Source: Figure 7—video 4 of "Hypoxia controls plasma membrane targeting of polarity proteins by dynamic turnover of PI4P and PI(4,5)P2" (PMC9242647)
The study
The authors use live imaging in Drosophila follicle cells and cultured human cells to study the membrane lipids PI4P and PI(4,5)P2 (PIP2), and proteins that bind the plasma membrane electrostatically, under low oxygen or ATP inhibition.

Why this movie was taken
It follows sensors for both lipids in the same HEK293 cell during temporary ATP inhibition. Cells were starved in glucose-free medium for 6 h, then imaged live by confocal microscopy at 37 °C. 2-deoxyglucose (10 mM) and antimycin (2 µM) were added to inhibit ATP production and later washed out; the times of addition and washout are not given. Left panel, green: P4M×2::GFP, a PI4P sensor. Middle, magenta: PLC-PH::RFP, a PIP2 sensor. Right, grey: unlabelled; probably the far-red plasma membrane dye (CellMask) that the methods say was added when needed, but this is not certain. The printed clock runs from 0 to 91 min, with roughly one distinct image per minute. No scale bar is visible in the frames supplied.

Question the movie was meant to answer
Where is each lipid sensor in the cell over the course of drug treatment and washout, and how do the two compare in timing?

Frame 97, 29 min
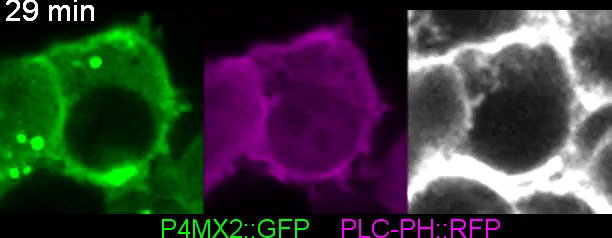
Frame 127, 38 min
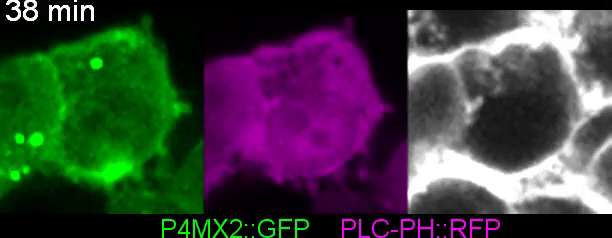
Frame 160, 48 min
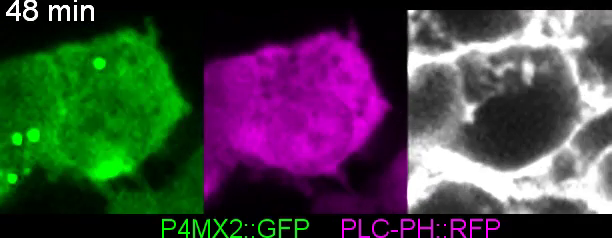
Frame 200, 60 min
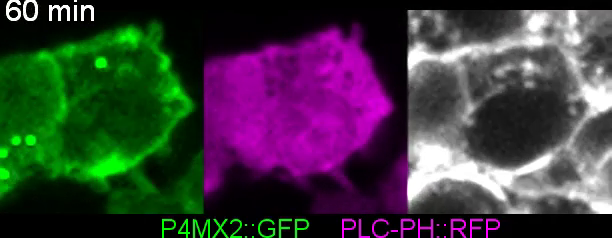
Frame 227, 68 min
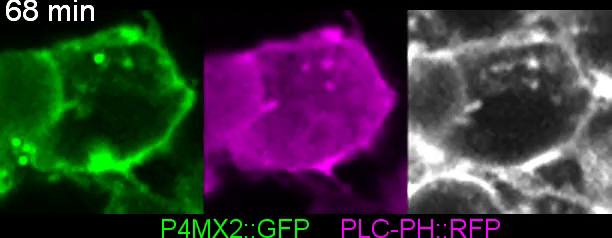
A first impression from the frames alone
Nucleus excludes P4M×2 for 30 min, then fills within about 1–2 min, as nuclear PLC-PH steps up. Seen: the nucleus is a sharp dark disc in P4M×2 at 29 min, mostly filled by 31 min and close to the cytoplasm by 33 min. PLC-PH evens out across nucleus and cytoplasm over the same minutes. PLC-PH still shows a thin dark nuclear outline and nucleolus-like patches long afterwards, and the membrane channel stays dark there. Nuclear P4M×2 falls again from about 54 min as rims return. Inference: a threshold-like permeability change, by small envelope rupture or pore dilation, fits better than slow diffusion, because free cytoplasmic sensor had already plateaued. A body pressed against a very round nucleus just before the event could mean mechanical load. Loss of active nuclear export is another possibility. Later emptying could be passive recapture by membranes and does not prove resealing.

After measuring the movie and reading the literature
Energy-starved cells' nuclei suddenly lose their barrier
When energy production was blocked, a protein normally kept out of the nucleus suddenly flooded in within one to three minutes in 3 of 7 measurable cells, as if the barrier around the nucleus had opened, while the other four showed no such jump; how it opens was not tested.

First, what could not be tested: these data have no rupture marker, no inert size ladder and no z-stack, so cause and mechanism are open. Four of seven scorable cells showed no sudden step.

The nucleus is kept distinct by an envelope whose pores hold back larger proteins (general knowledge). ATP inhibition releases two lipid sensors from membranes into the cytoplasm, turning them by accident into probes of that barrier.

The observation is right. P4M×2 builds up in the cytoplasm for about 30 min while the nucleus hardly changes (21 to 28 grey levels). In the next image it is 60, then 69, and the cytoplasm falls. The jump is about 13 standard deviations above ordinary change, and PLC-PH steps in the same image. The gain has the shape of the nucleus in both colours, while the membrane dye there is unchanged, so a focus shift is very unlikely.

Two other cells do the same. In video 3 the top nucleus goes from 63 to 106 in two images at 32-34 min, with the ATP sensor flat. In video 2 a dim neighbour's nucleus, constant at 14 for about 16 images, rises to 18 in three images as its cytoplasm falls; this was probably just after washout. One other cell filled gradually and three kept P4M×2 out. A still of a further cell shows exclusion at 64 min.

A sudden permeability change is therefore well supported. P4M exchange rose about a hundredfold, more than loss of active export could give. A tear is slightly preferred for its all-or-none timing. Against it, no hole, bleb or shrinkage is seen, and the larger sensor entered at least as fast as the smaller. Failure of the pore barrier remains a serious rival. Nuclear rounding does not help, because a nucleus that never stepped rounded up too. The bright body is not needed.

When P4M×2 returned to membranes, the main nucleus emptied with the cytoplasm. The earlier slow exchange predicts 126 grey levels left, fast exchange 51, and 47 was observed. So in this one cell the barrier was probably still open at 54-67 min. Whether it closed is unknown.

The paper avoided nuclei in its measurements and does not mention the event, though Figure 7C shows frames on either side. The nearest opened study found unchanged pore size after the same kind of ATP depletion. What is left as new is the abrupt single-cell event; rupture markers would decide its cause.

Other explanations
1. Pore-barrier failure through calcium, pH or loss of transport receptors (about 33%). For: uniform filling, no visible hole, no shrinkage. Against: all pores of a cell must switch within minutes while 4 of 7 cells do not step; STORM found unchanged pore radius after ATP depletion in U2OS; 24 h respiratory-chain inhibition tightened transport in HeLa.
2. Loss of active export (about 7%). Against: this leaves only the resting leak, 0.009/min for P4M, about 100 times too slow; MaLionR has fallen by about 10 min, long before the steps at 31, 33 and about 54 min. It could explain gradual filling as in video 3 bottom. CRM1 block untested.
3. Focus or section shift (under 3%). Against: nuclear dye flat in 3 of 3 steps, MaLionR flat in video 3, nuclear outline and nucleoli stay put. No z-stack exists.
4. Display scaling, splice or bleed-through (under 2%). Against: gain limited to the nucleus, unequal in the two channels, neighbours constant.
5. Mechanical load from the bright body: present from frame 1 in the main cell and not seen in the video 3 top cell, so not required.

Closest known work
Nearest opened: PMC12945098, same kind of ATP depletion (antimycin or azide with 2-deoxyglucose) in U2OS; pore radius unchanged, no apparent envelope change at 30 min. Fixed cells, so no single-cell permeability over time.
PMC13488040 (opened): respiratory-chain inhibitors for 24 h restrict passive dextran entry in HeLa; opposite direction.
PMC7184752 (opened): review of caspase-independent envelope leakiness, with nuclear influx of a 104 kDa reporter and transient Bax-dependent ruptures; same kind of event, apoptotic triggers.
PMC8657813 and PMC8909658 (openings only): interphase ruptures and repair under mechanical or lamin defects.
Left as new: an abrupt, single-cell loss of the barrier under acute ATP inhibition in 3 of 7 HEK293 cells, two of which were followed as their sensors returned to the membrane.

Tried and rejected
Focus shift, splice, bleed-through and a movie-wide change were tested and rejected. Results against the reading: no resolvable entry point and no nuclear shrinkage; rounding also in a nucleus that never steps; 4 of 7 cells without a step; P4M's added rate exceeds PLC-PH's; the video 2 step is only about 4 grey levels and probably after washout. The regression for washout exchange gave a meaningless negative value and was replaced by a forward model, which assumes no active export. Automatic nuclear outlines fail once contrast is lost and are ignored there. Closure cannot be judged after about 70 min. Nine literature searches (30-34 and the source) found no matching report; only titles and abstracts of open papers were searched.

